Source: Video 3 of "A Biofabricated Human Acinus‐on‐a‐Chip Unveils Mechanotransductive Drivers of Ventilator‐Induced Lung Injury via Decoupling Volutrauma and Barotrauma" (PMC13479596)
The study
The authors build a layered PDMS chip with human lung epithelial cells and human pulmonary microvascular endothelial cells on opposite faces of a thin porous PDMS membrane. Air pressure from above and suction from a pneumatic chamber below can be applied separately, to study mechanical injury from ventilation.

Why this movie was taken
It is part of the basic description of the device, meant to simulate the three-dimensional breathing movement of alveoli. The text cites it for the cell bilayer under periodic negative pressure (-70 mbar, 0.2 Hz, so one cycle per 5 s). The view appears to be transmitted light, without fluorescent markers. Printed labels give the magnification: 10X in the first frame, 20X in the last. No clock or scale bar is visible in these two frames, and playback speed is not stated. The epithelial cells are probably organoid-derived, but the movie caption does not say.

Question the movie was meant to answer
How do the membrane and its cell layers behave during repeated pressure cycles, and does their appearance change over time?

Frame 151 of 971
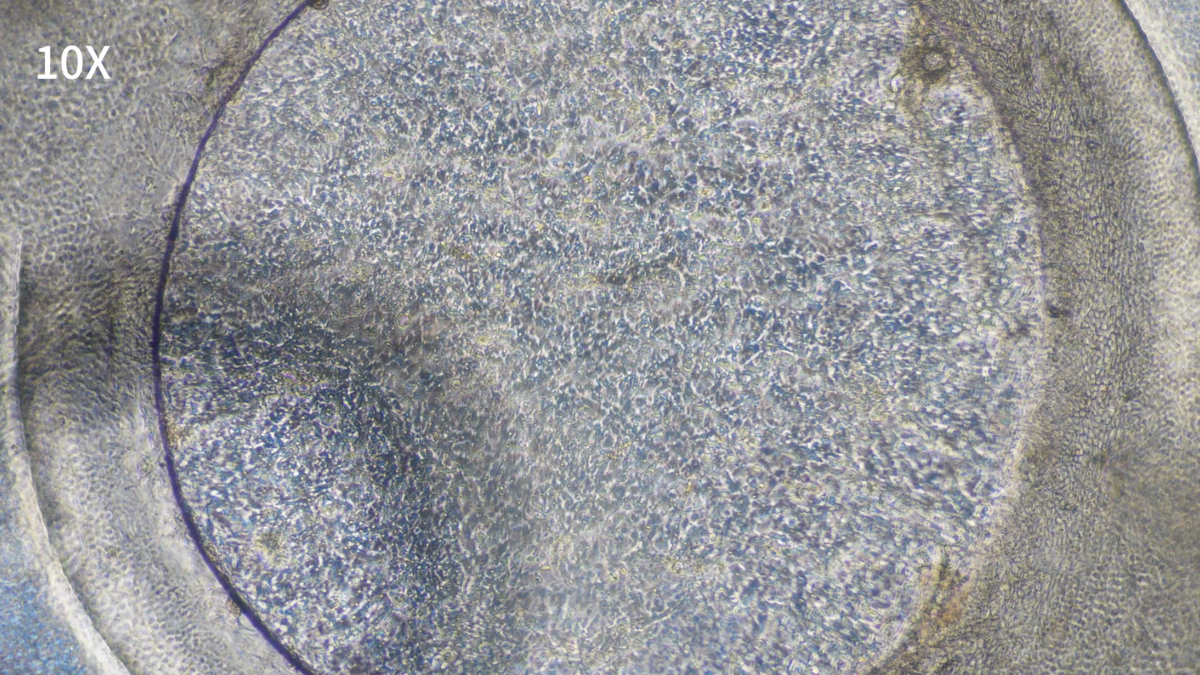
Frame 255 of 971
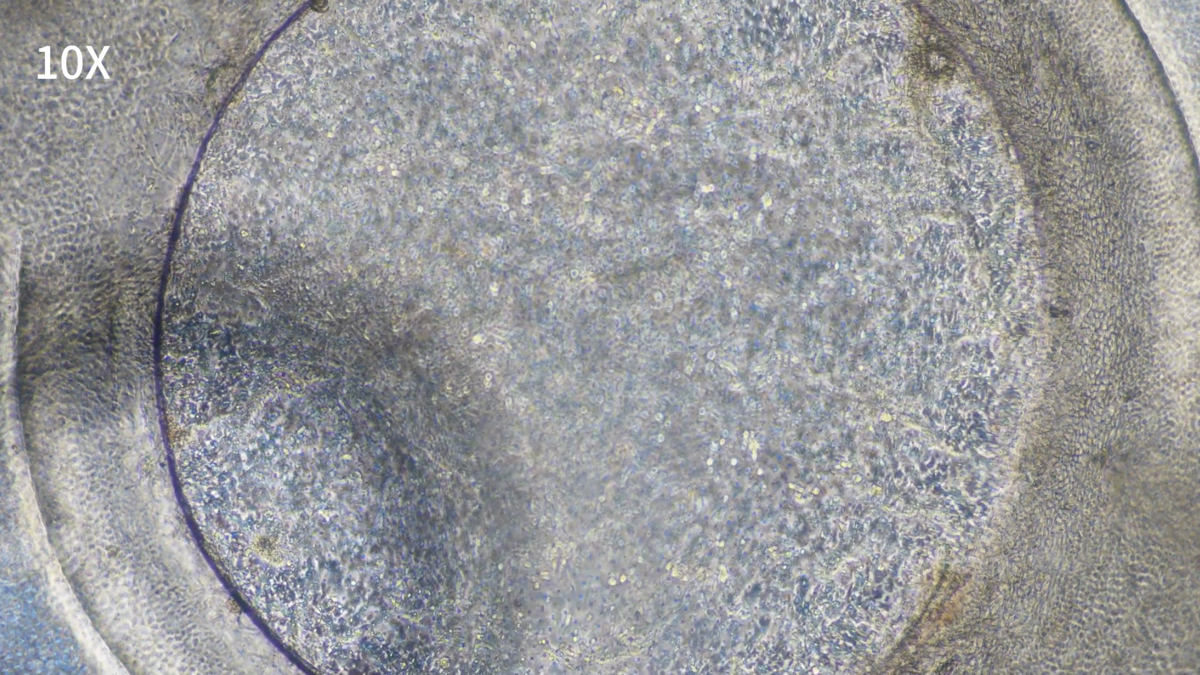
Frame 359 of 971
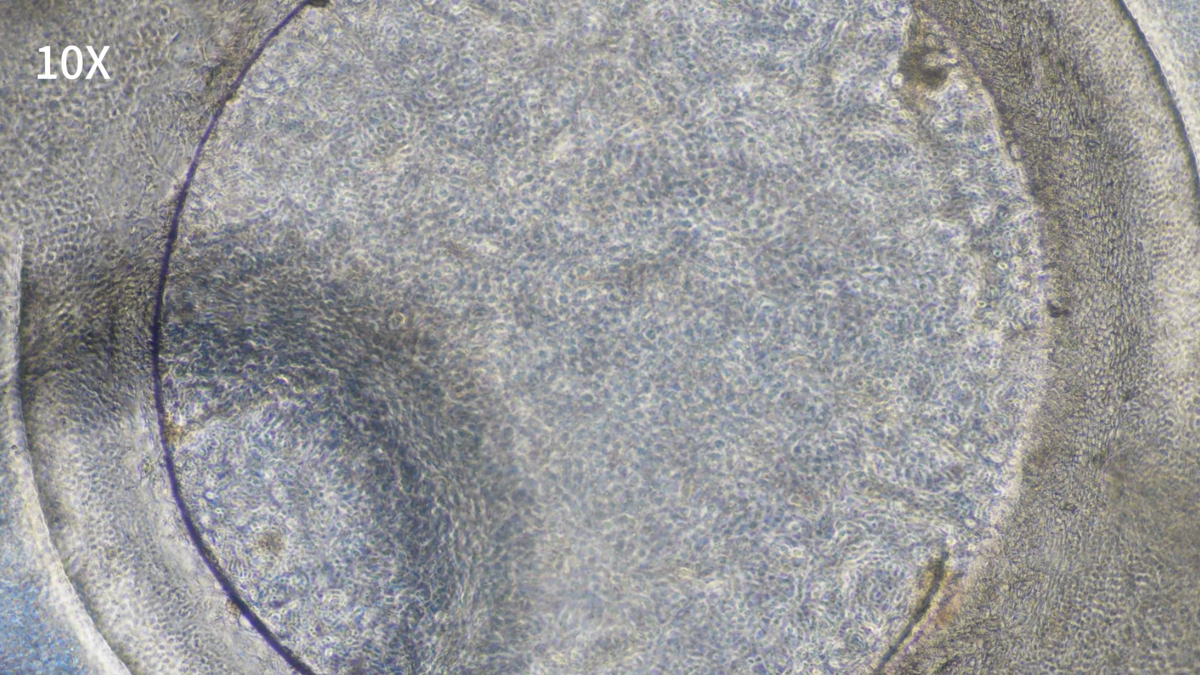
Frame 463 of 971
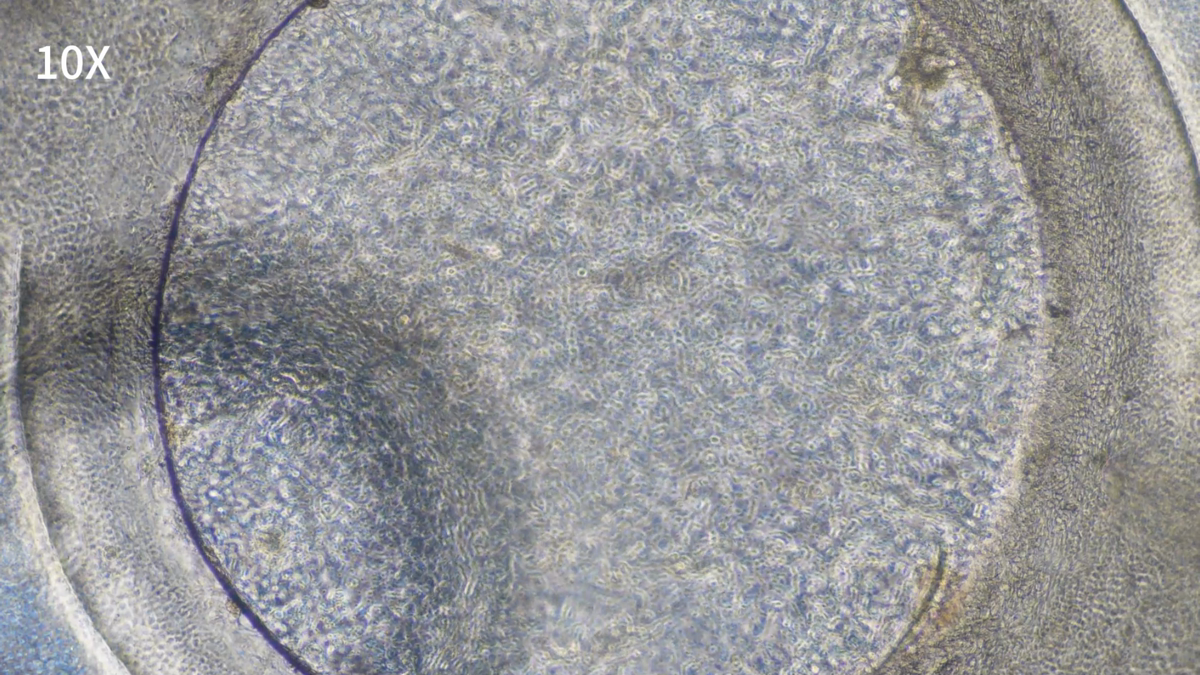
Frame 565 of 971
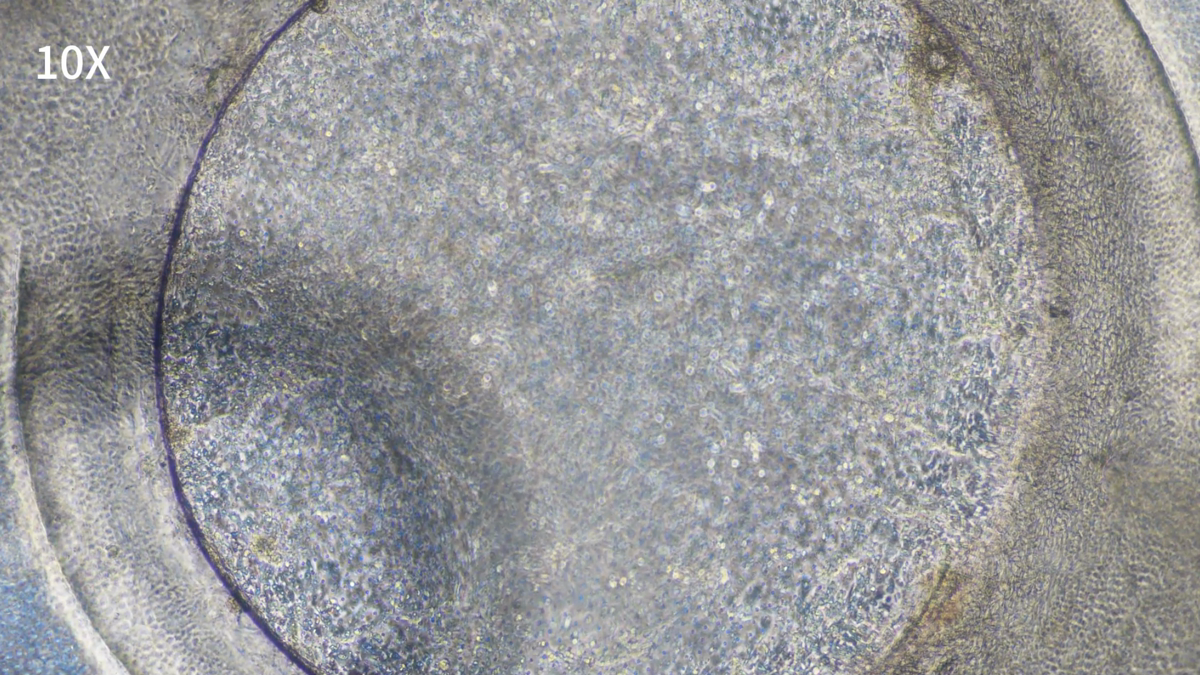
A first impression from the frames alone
The bilayer domes to both sides of flat, so cells are cyclically lengthened twice per pressure cycle. Frames: the sheet alternates between a soft-cobblestone dome and a blurred-centre dome, and passes a sharp, least-spread state between them. My tracking in the notes gave about 4.5% longer central spacing in both domes at 10X, repeating every 150 frames. Background: the drive is one negative pressure at 0.2 Hz, which need not push the sheet past flat. Inference: cells may receive roughly 0.4 Hz length cycling from a 0.2 Hz pressure cycle, so the nominal rate would understate the dose. The crossing looks smooth, without a snap, which fits liquid-volume drive or a tensioned sheet better than buckling of a compressed dome. The cause is open.

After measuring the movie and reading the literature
Lung-chip sheet stretches twice per breathing cycle
In one movie of a lung-on-a-chip, the cell-covered sheet appears to bulge to one side of flat and then to the other, so its central area widens by about 8-9% twice in each repeating cycle.

What is missing comes first. There is no side view, so opposite dome heights are inferred. No figure of the paper could be opened, and the tracker was not tested on a synthetic deformation. All evidence is one movie, two shots, probably one chip.

The movie shows a sheet of human lung cells over a round hole, under what the paper calls periodic suction at 0.2 Hz. The first reader said that the sheet domes to both sides of flat and lengthens the cells twice per cycle. I tried to break that claim, and at 10X it held.

In 5 of 5 complete excursions between flat states the centre expanded: about 9% in projected area in one phase and 8.5% in the other, with all 6 minima closing to within 0.2%. Nine-tenths of the area signal is at twice the cycle rate. At 20X, 5 of 5 excursions also expand, but the two phases are unequal, in the reverse order, and the patch jumps sideways at the blurred crossings, so only the alternation counts there.

The obvious trap is focus. A sheet moving one way through the focal plane would also look sharp twice. Three things argue against that. Displacement is outward in both phases, greatest near mid-radius and about zero at the rim, as in a clamped sheet and unlike a magnified image; the shadowed left side is irregular. In one phase a ring of sharp focus travels toward the rim and back, and in the other none appears; the outermost times are only bounds. The solid silicone around the hole moves inward in one phase and outward in the other, mostly at the basic cycle, though not purely radially and with some poor registrations. That small shift may be elastic or optical; either way something in the load changes sign once per cycle.

The 0.4 Hz figure assumes that 150 frames are the stated 5 s; the two-to-one ratio does not. The cause of the reversal is untested. A liquid offset or a two-way controller would each do it. No snap was seen, and liquid-volume drive and tension were neither supported nor refuted.

The text read says only that the barrier shows stable cyclic expansion and contraction, and assigns 8% strain to -70 mbar. My central projected value is of that order in each phase, but is not the same quantity as whole-dome surface. Figures 1l and S2g may already plot the doubling. The nearest paper opened stretches lung cells 'bidirectionally' without stating this; a related suction chip states downward deflection.

The geometry is elementary. The use is practical: stretch count and curvature should be measured and not read from the pump setting.

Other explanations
1. One-sided dome plus focus-dependent magnification (the stated refuter): about 4%. Against: a magnification change grows with radius, while the displacement returns to about zero at the rim. By my arithmetic, making one-sided motion look symmetrical would need about 17% magnification loss, while the surround changes about 0.2% with opposite signs. Only a height trace would exclude it outright.
2. One-sided dome crossing a mid-height focal plane twice: about 2%. It gives two sharp moments, but not minimum spread at those moments.
3. Tracking artefact, drift or looped footage: about 1% at 10X; spread closes to 0.2% in 6 of 6 minima and frames a period apart differ. At 20X tracking errors are likely to explain the unequal phases and sideways jumps, with tilt or parallax as an alternative.
4. Small lens effect from the second membrane: may itself cause the surround signal, so that signal is not proof of PDMS bulk strain, but it is odd in sign and about 0.2%, and cannot make an even 4% stretch.
5. Snap-through buckling: not seen at two-frame sampling at 10X; a faster jump is not excluded, and 20X crossings are too blurred to judge. The exponent between surround motion and strain (1.09-1.16) matches neither an untensioned (2/3) nor a pretensioned (2) sheet under a linear gauge. So the reader's liquid-volume or tension idea is not supported or refuted.

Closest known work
Nearest: PMC3066868 (opened; abstract only): lung epithelial cells on siloxane membranes 'stretched bidirectionally', up to 20% surface increase. Same: sinusoidal area stretch of lung cells on a compliant membrane. Differs: 'bidirectional' may mean biaxial; no two-sided passage or doubled rate is stated.
Nearest device: PMC6360510 and PMC6156575 (passages): same two-membrane suction principle; the first states the alveolar membrane deflects downward. The second says the thin membrane is highly sensitive to pressure gradients and monitors its deflection during medium exchange, so an offset is plausible. No two-sided breathing in the passages read.
PMC10428094 (passages): 0-1 mbar sinusoidal pressure, displacement by xzt confocal at 0.17 Hz. PMC12593192 (passages): positive-pressure protrusions. PMC13360101 (passages): upward only.
Left as new: only that, in this one movie of a nominally suction-driven chip, the stretch repeats twice per cycle with both excursions nearly equal. Seven searches (titles and abstracts only) found no such report.

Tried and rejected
Two sharpness peaks per cycle taken alone as proof: rejected, because one-sided motion through focus gives them too. Optical-flow shifts outside the well as the gauge: replaced by direct patch registration. Reading tension from the strain-load exponent: inconclusive. Using the 20X shot for exact strain: rejected, because of jumps and drift. Testing in S1 or S2: not possible. Opening figures: refused. Not run within the call limit: a synthetic-deformation control for the tracker and an independent tracker at 20X.

